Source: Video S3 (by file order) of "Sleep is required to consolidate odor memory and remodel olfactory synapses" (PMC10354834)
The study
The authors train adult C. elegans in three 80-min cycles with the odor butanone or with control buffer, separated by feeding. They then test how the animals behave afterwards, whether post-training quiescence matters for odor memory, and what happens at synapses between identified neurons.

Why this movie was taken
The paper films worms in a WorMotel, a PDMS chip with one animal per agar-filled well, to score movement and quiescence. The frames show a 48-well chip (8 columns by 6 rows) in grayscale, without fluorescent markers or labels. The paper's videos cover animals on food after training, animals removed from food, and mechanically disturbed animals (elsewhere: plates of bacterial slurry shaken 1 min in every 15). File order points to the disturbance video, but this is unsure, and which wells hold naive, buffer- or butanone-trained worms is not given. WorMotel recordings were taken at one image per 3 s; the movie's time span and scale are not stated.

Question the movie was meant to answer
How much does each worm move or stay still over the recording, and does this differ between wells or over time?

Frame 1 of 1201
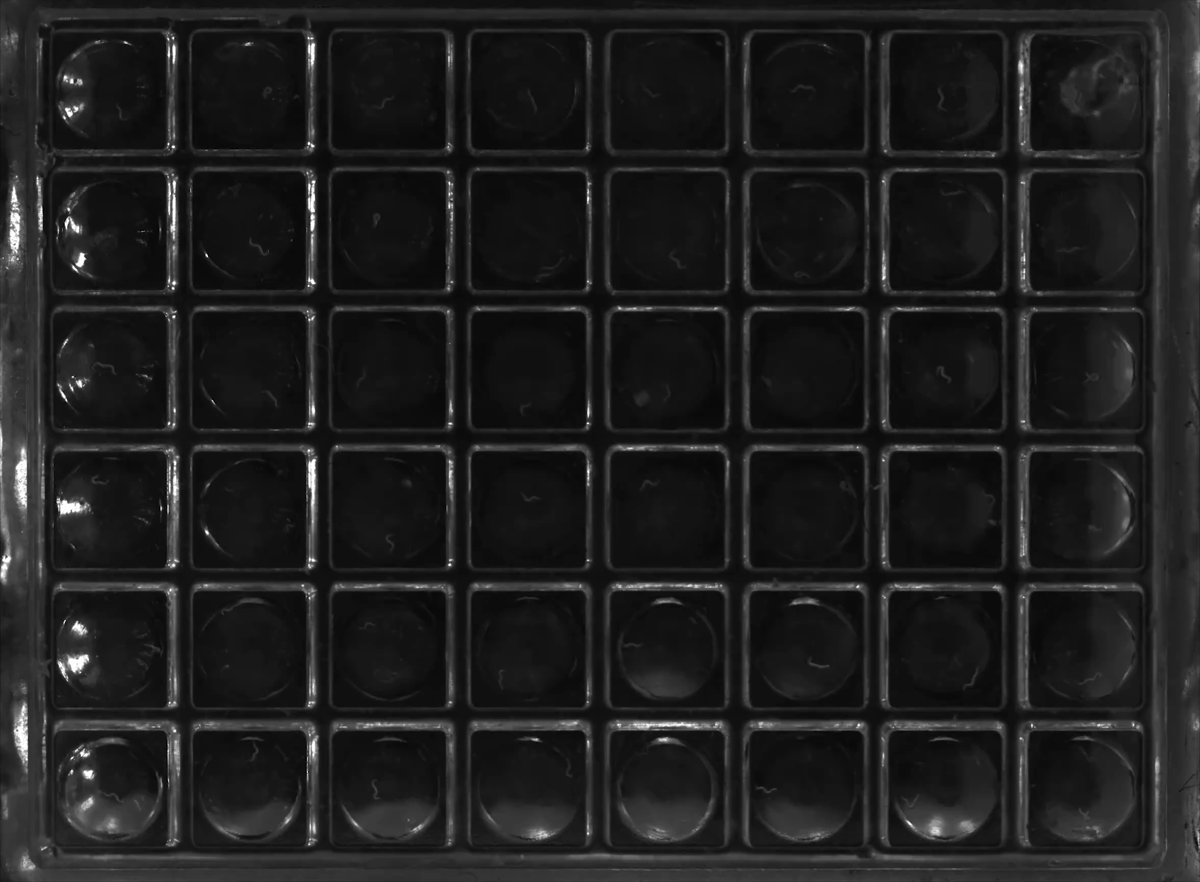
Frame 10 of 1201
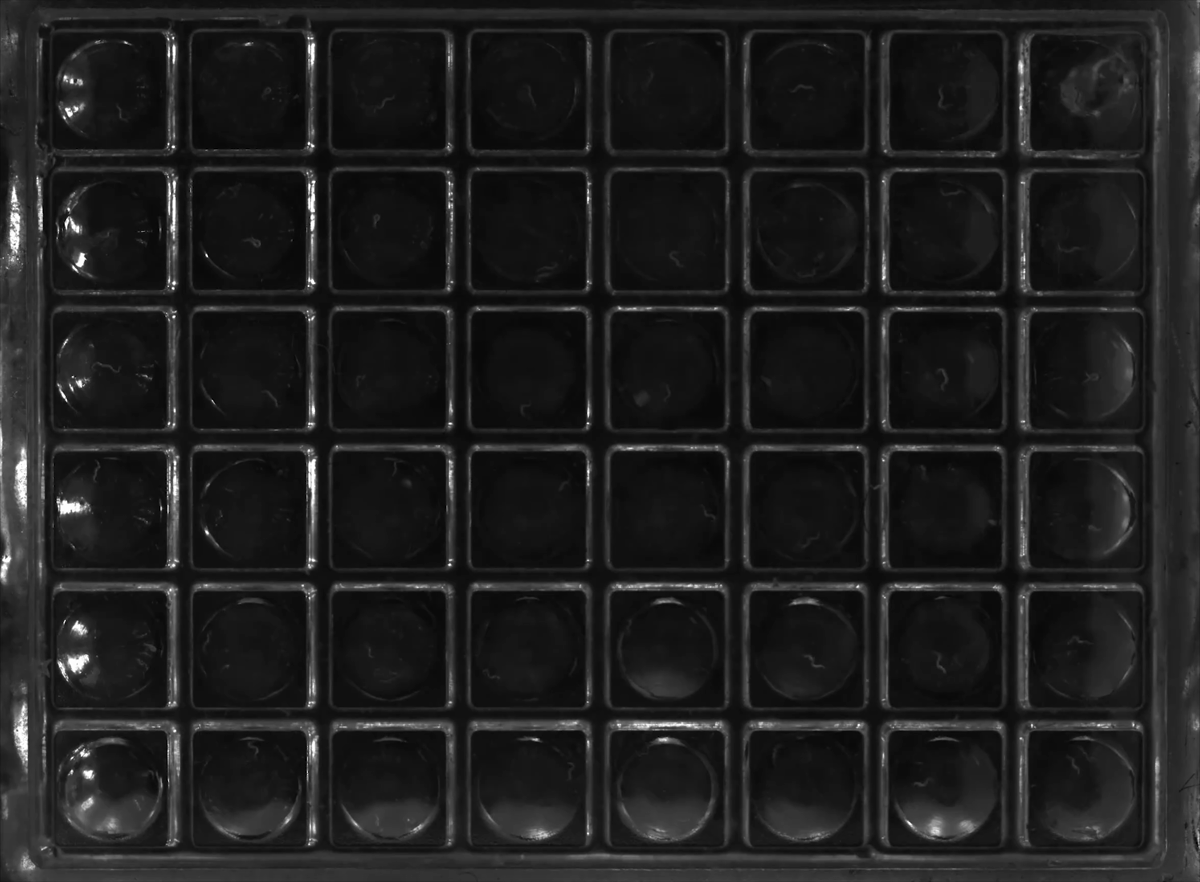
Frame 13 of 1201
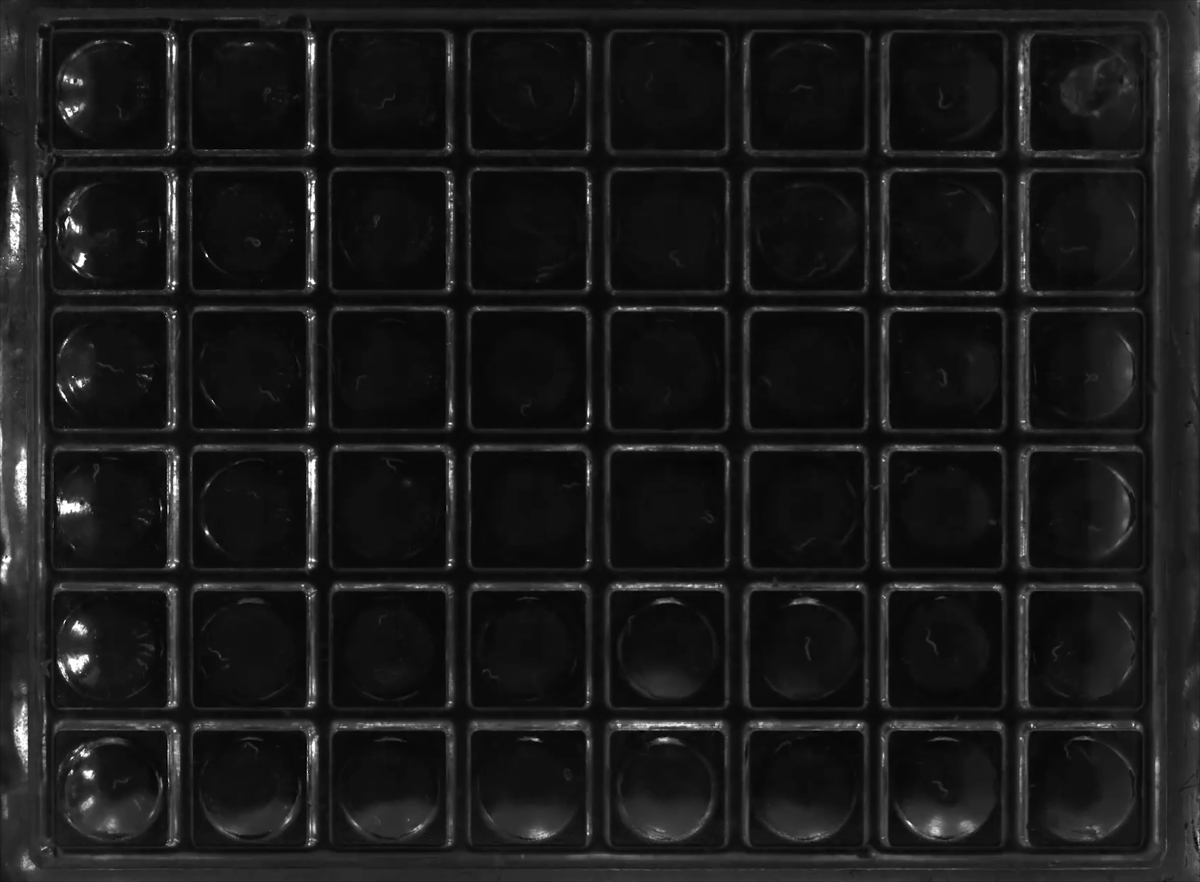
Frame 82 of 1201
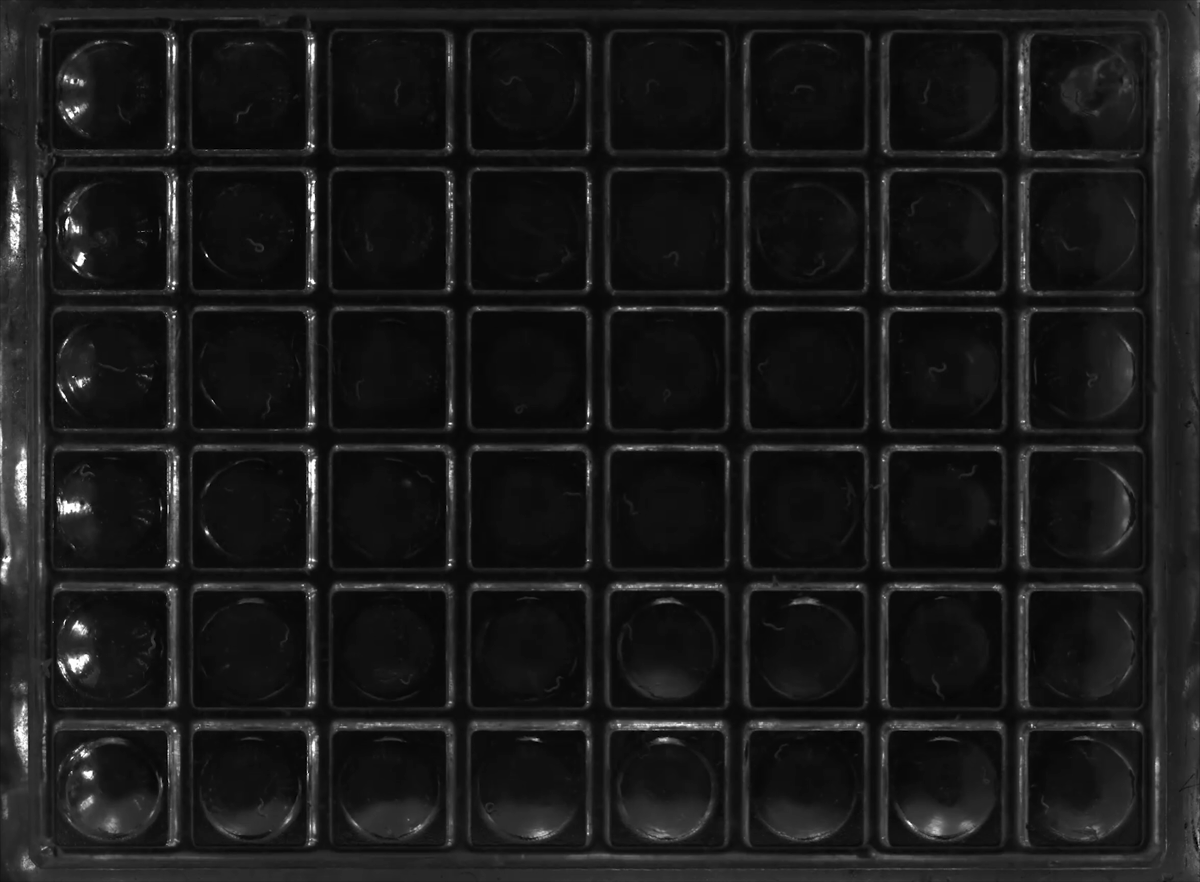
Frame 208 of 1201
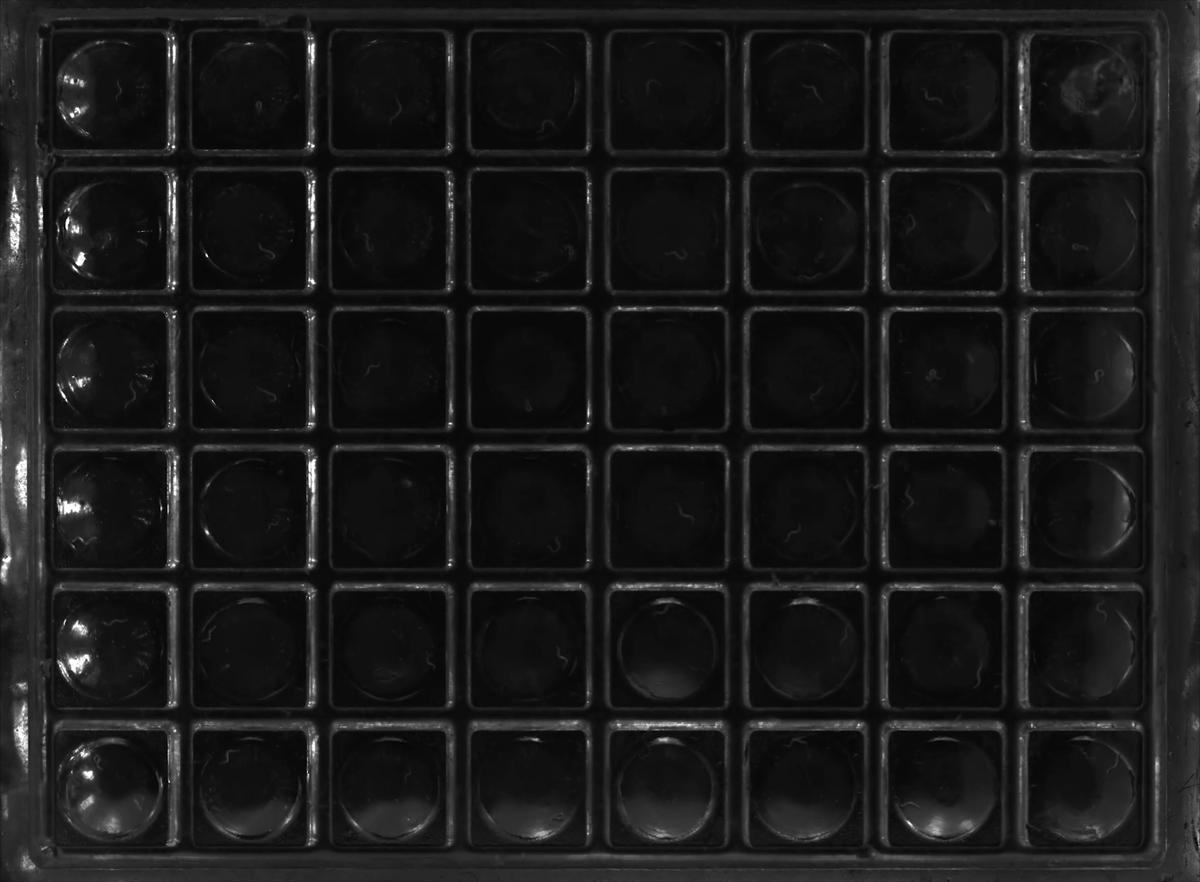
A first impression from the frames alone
Roamers gain ground over the hour and move from crossing wells to lapping the agar margin. Net progress rises from about 0.06 mm/s before frame 82 to about 0.16 mm/s in frames 958 to 1108, and time near the margin rises from about 60% to about 80% (notes, assuming 3 s frames and standard well spacing). All 13 well-tracked roamers rise, with no sign of tiring. Released AVA/AIB-type turning drive after food loss would give longer runs, as in the local-to-global search switch. But that switch takes about 15 min in other work, and this rise appears to continue longer. In a small round well, fewer turns alone would bring worms to the edge, so margin use and net progress may be one change. Drying agar is another possible cause.

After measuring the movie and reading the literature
Apparently unfed worms cover more ground over an hour
In this film, apparently one hour long, 21 of 24 worms that seem to have been left without food covered more ground per unit time at the end than at the start, about double at the median, with fewer pauses and, in the clearly tracked wells, faster top progress, while their seemingly fed neighbours stayed put.

What cannot be tested comes first. The decoded frames are about 9 s apart, wells are unlabelled, and no other movie shows unfed worms in wells. True turn rate, crawling speed and the cause of any change are therefore inferred.

The chip divides cleanly: upper-row worms stay local while lower-row worms sweep their wells. The paper describes a chip with half the animals fed and plots their quiescence (Fig S4F), so I read the lower rows as unfed.

The central observation holds for this one chip. Net progress rises in 21 of 24 lower wells, from a median of 0.066 to 0.122 mm/s. It keeps rising after 15 min in 23 of 24. Upper rows show no trend. Pauses fall in 19 of 24. The second half of the observation does not hold firmly: worms use the margin from the start, and the shift is 9 of 14 in clean wells, not significant. Some worms decline, and one nearly stops for minutes.

The first reader proposed fewer turns. Worms keep lap direction more in clean wells (11 of 14), but sharp turns do not fall significantly in either set. Meanwhile the longest steps lengthen in 13 of 14 clean wells, although with all wells this is 18 of 24 at borderline significance and the ten poorly tracked wells split evenly. Simulated walkers change typical progress, but hardly their longest steps, when only reversals change. The best fits therefore combine faster crawling with fewer reversals, but an intermediate fixed speed is not firmly excluded.

Two known processes could supply this. Off-food worms turn less and less over 50 min (PMC5662291), the nearest result. Worms that swam for 90 min crawl less than half as far and recover within an hour (PMC5385602); training here is three 80-min cycles in liquid. Nothing in this film separates them. Drying is less likely, as optical change and edge position do not predict the rise, but there is no humidity control.

The figures I opened (1, 3, S1, S2, S4, S7) do not plot this ramp. What is left as new is modest: a near-linear hour-long gain in small wells after training, with a probable speed component. Comparing unfed worms that did and did not swim, at full frame rate, would decide it.

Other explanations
1) Turning/pausing change alone, the first reader's local-to-global switch: about 30%. For: pauses fall (19/24), lap direction persists more in clean wells (11/14), published turn rates fall over 3000 s, intermediate fixed speed fits tolerably. Against: step ceiling up 13/14 clean, lap speed up 17/21, sharp turns not reduced (10/23 up). An abrupt switch by 15 min with a plateau is against the data: 23/24 slopes stay positive after 15 min. Worms were on foodless plates before loading, so food loss began an unknown time before frame 1.
2) Recovery from swimming or handling: about 40% as a contributor, 20% as main cause. For: timing and size match; buffer- and butanone-trained worms on food are both slower than naive (Fig 1F, Fig S2B), which the authors link to sleep. Against: no direct test; feeding separated cycles.
3) Drying agar: about 15%. For: agar brightness rises a little in all rows and row 6 glare shrinks 1120 to 758 px. Against: optical change does not predict the rise (rho -0.14, p=0.50); edge and inner wells alike (0.053, 0.065, p=0.67); crawled radius 53.6 to 55.3 px, no steady trend. Weak proxy; no humidity control.
4) Tracking artefact: about 5% for net progress. Against: filtering slips does not change it, upper rows flat, drift at most 0.15 px. Detection falls slightly late in all 24 wells (kept steps 0.86 to 0.81, p=0.04), not significantly in clean wells.
5) Wall guidance alone: under 5%. Steps starting in the interior rise in 10/12 clean and 16/20 wells; within-well margin-step correlation 0.23 clean, 0.36 all.

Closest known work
Nearest: PMC5662291 (opened): off-food worms' turning rate falls over 3000 s (765 s constant) and diffusion nearly doubles from the first to second 900 s. Same: ground covered grows through an hour-scale window. Left as new: confined wells after odor training, a near-linear rise better than a 12.75-min exponential, and a rising step ceiling in clean wells.
PMC5385602 (opened): crawling less than half of control after a 90-min swim, normal within 1 h. Same size and time scale; differs in seeded plates and no odor training.
PMC4358340 (opened): turns fall abruptly at about 15 min; no plateau seen here.
PMC12310198 (opened): continuous exponential decay of reorientation over 45 min; only about half of worms show one switch. Differs: reorientations, not speed.
PMC3818405 (opened): directed paths for about 1 h off food, citing suppressed turning; no speed ramp in passages read.
PMC5484621 (opened): WorMotel geometry, 3 mm wells at 4.5 mm; no off-food ramp in passages read.
PMC8879058 (opened): dopamine and food-search speed of a mutant; no hour-long ramp in passages read.

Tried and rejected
Drift and repeats: shift at most 0.15 px, no duplicate frames at this spacing; frame 1 dropped for its brightness change. Tracking slips as cause: filtered out, result unchanged. Margin shift as driver: interior steps rise too. Exponentials of 5, 10 and 12.75 min: worse than a line. Single step versus ramp per well: an upward step wins by AIC >2 in 6 of 14 clean wells, at about 20-45 min; undecided elsewhere. Edge wells, optical change: no relation. Left versus right halves, possible training groups: 9/12 and 12/12 rise, medians 0.051 and 0.063, p=0.21; identities unknown. My searches for a direct report of a speed rise off food found none, but they cover titles and abstracts of open papers only.

